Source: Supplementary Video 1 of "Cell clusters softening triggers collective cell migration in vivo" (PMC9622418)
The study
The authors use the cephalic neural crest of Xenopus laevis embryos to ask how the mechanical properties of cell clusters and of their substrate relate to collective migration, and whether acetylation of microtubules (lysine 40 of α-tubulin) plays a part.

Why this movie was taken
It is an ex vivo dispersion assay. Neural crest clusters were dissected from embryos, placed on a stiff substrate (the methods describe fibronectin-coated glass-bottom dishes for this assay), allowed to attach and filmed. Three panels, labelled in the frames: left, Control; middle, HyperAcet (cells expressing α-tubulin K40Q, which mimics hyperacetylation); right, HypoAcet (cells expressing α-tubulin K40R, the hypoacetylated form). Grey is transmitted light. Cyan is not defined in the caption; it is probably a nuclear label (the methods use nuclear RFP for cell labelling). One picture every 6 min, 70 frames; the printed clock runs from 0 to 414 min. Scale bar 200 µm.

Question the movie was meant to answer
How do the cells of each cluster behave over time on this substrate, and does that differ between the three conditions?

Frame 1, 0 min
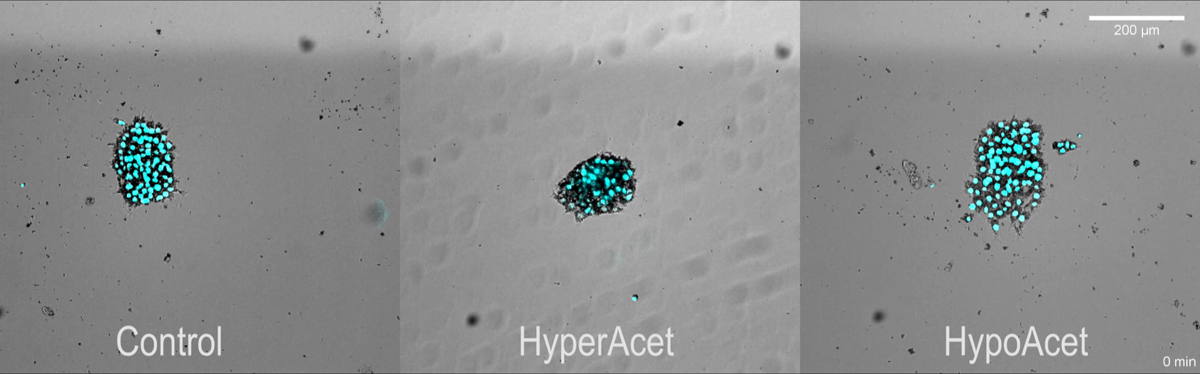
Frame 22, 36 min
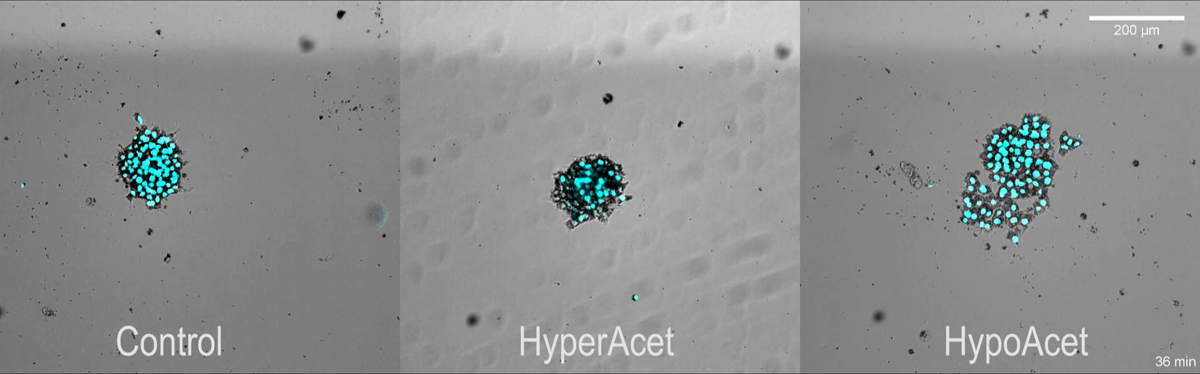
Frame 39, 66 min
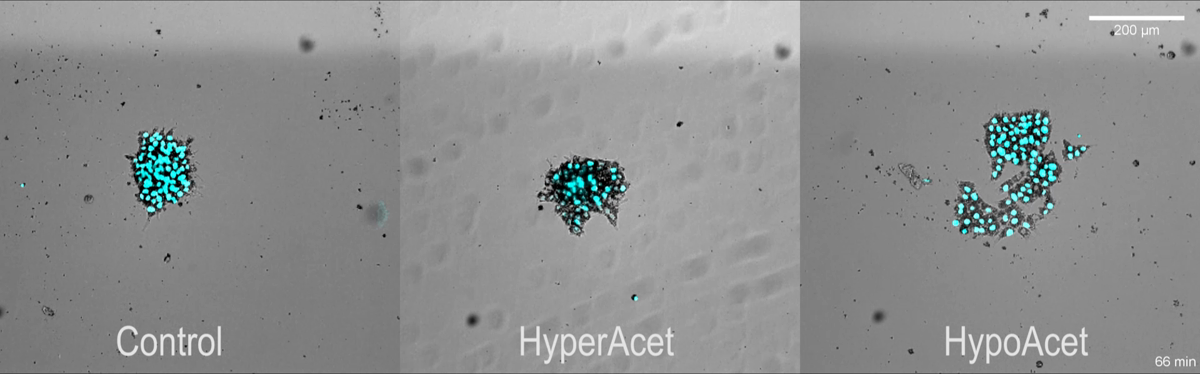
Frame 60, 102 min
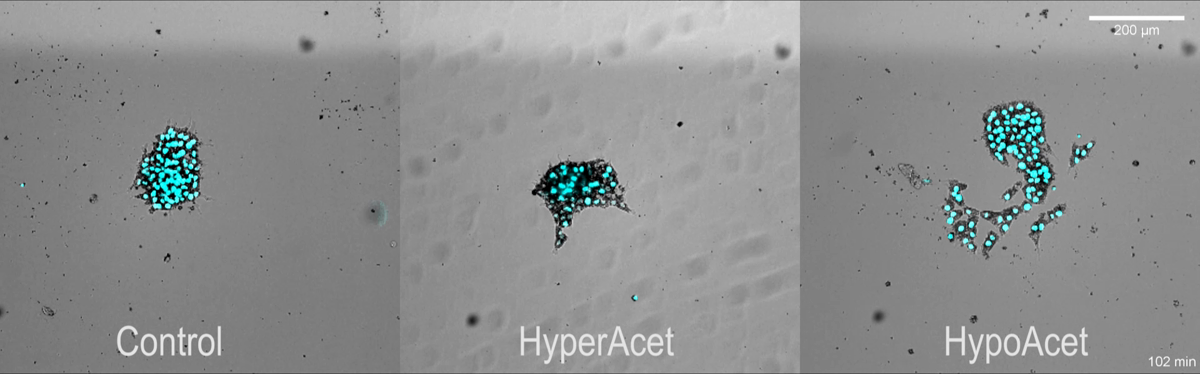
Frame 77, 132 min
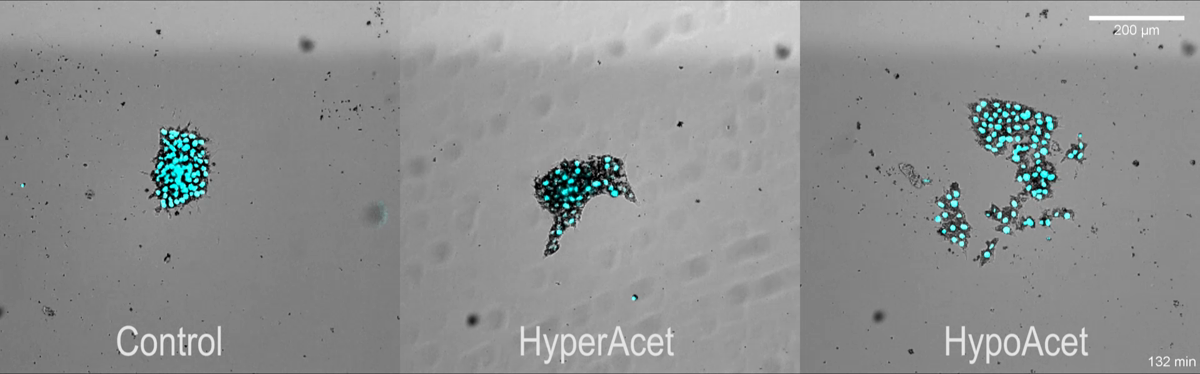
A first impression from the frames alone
The cohesive Control cluster travels as a unit in one direction without an imposed gradient. The notes describe Control as mostly reshaping. Across the contact sheets, however, its centre shifts almost monotonically toward one side, by roughly 150 µm against the scale bar (by eye), or about one cluster diameter. Debris specific to that field stays in place. HyperAcet shifts by a smaller amount in a different direction, so a shared stage drift is unlikely. Cohesive neural crest clusters usually need a chemoattractant or a confining boundary for sustained directed migration; a free cluster on uniform fibronectin should spread symmetrically. Possible causes are an inherited polarity from the explant, a stable imbalance of edge traction, a fibronectin gradient, or an unseen neighbouring explant. Dispersal counts miss this: Control may be migrating collectively instead of failing to disperse.

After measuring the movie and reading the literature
Unguided neural crest cluster drifts steadily one way
In this movie one untreated frog neural crest cluster crawls about 160 µm to one side over seven hours while the dish debris stays put, first as a whole and later by one-sided stretching, a kind of unguided one-way movement that earlier neural crest papers already mention.

The cause of this movement cannot be tested here: there is one Control cluster, no coating map and no view of neighbouring explants. What can be tested is whether it moved, and it did. The nuclear centroid of the Control explant shifts about 160 µm along x in 414 min, with 13 of 13 half-hour steps the same way. Debris in 4 of 4 patches stays within one pixel, and the matching recovers shifts that were injected on purpose.

Early on the movement is collective. In the first third 49 of 53 nuclear track segments go +x, and the rear of the cluster (20.2 µm/h) keeps up with the front (23.9). Later the front continues at 24.0 µm/h while the rear slows to 3.5, an interval that includes zero, with 12 of 24 rear segments going +x. The cluster stretches, forms lobes and sheds a few cells. 'Travels as a unit' therefore holds for the early hours only; afterwards the shift is increasingly one-sided spreading.

Control is not unique in moving coherently. In the first third 25 of 26 HyperAcet segments go the other way, at a similar speed (22.9 µm/h); that cluster then reverses. What sets Control apart in this movie is persistence, in one cluster, and no genotype effect can be drawn. Other movies do not repeat it: the Video 3 Control disperses, and its compact clusters barely move.

The interpretation is partly supported. Directed movement without a gradient is not exceptional for this tissue: Theveneau and colleagues describe control Xenopus explants spontaneously moving in one direction, and Woods and colleagues state that crest groups on fibronectin do so without external signal. Their model's runs reach two hours; seven hours in one cluster is a number, not a new phenomenon.

The first reader's methodological point stands. Rg² is measured about the centre of mass, so translation is invisible to it, and neither the text nor the figures opened report it. The authors do not treat Control as failing to disperse: its Rg² rises after about 10^4 s.

Spontaneous polarity or a polarity inherited from the embryo is the likeliest cause (inference). A coating gradient or a hidden explant remains possible. A protrusion index found no stable bias towards the leading side, which does not help the internal-polarity reading.

Verdict: a real movement of one cluster, of a known kind. Low interest.

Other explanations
1. Unseen external cue, such as a coating gradient or another explant outside the crop (about 28%). For: 13 of 13 steps in one direction; explants are reported to move towards each other. A stationary blurred cyan object lies roughly along the path, but one alignment is not evidence of attraction and it may be dirt or floating debris. Against: no in-focus labelled explant on that side of the panel. Not excluded.
2. Asymmetric dispersal alone pulling the centroid (about 9%). For: fits the last third (rear 3.5 µm/h, interval includes zero; front 24.0). Against: in the first third the rear moves at 20.2 µm/h [14.8, 25.8].
3. Stage drift, tilt or flow (under 2%). Debris shift at most 1 px, with injected shifts recovered.
4. Segmentation or compression artefact (under 1%). Mask, nuclear, edge and track measurements agree.
5. Genotype effect: not testable with one cluster per condition, and HyperAcet's early coherent run (25 of 26) speaks against a simple Control-only reading.

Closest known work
Nearest: PMC2913244 (Theveneau 2010, opened). Xenopus neural crest; compares control explants spreading randomly in all directions with control explants 'spontaneously moving in one direction'. Same tissue and same kind of event. It also says PBS-bead controls spread radially. What is left as new: only numbers for one cluster (about 7 h, 160 µm, and the change from translation to stretching); I saw no such numbers in the passages read.
PMC4152153 (Woods 2014, opened): NC groups on fibronectin migrate collectively and directionally without external signal; model groups hold direction for up to two hours with reorientations. Differs in duration.
PMC12822358 (JCB 2026, opened in part): clusters chemotaxing to SDF1; a gradient is imposed.
PMC3272547 (C3a coattraction, not opened): coattraction keeps clusters cohesive.
PMC8786814 (not opened): theory of cohesive clusters on a stiffness gradient.

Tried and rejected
Stage drift. Whole-cluster rotation (1.5–3.3 µm/h). Spreading alone (early rear third moves 20.2 µm/h). Chance summation of independently directed cells. Rejected as our own claims: unit travel for the whole movie (rear stalls late, 12 of 24), coherent motion unique to Control (HyperAcet 25 of 26 early), and a leading-edge protrusion bias. A check returned no output and is not used. Searches in checks found nothing closer.

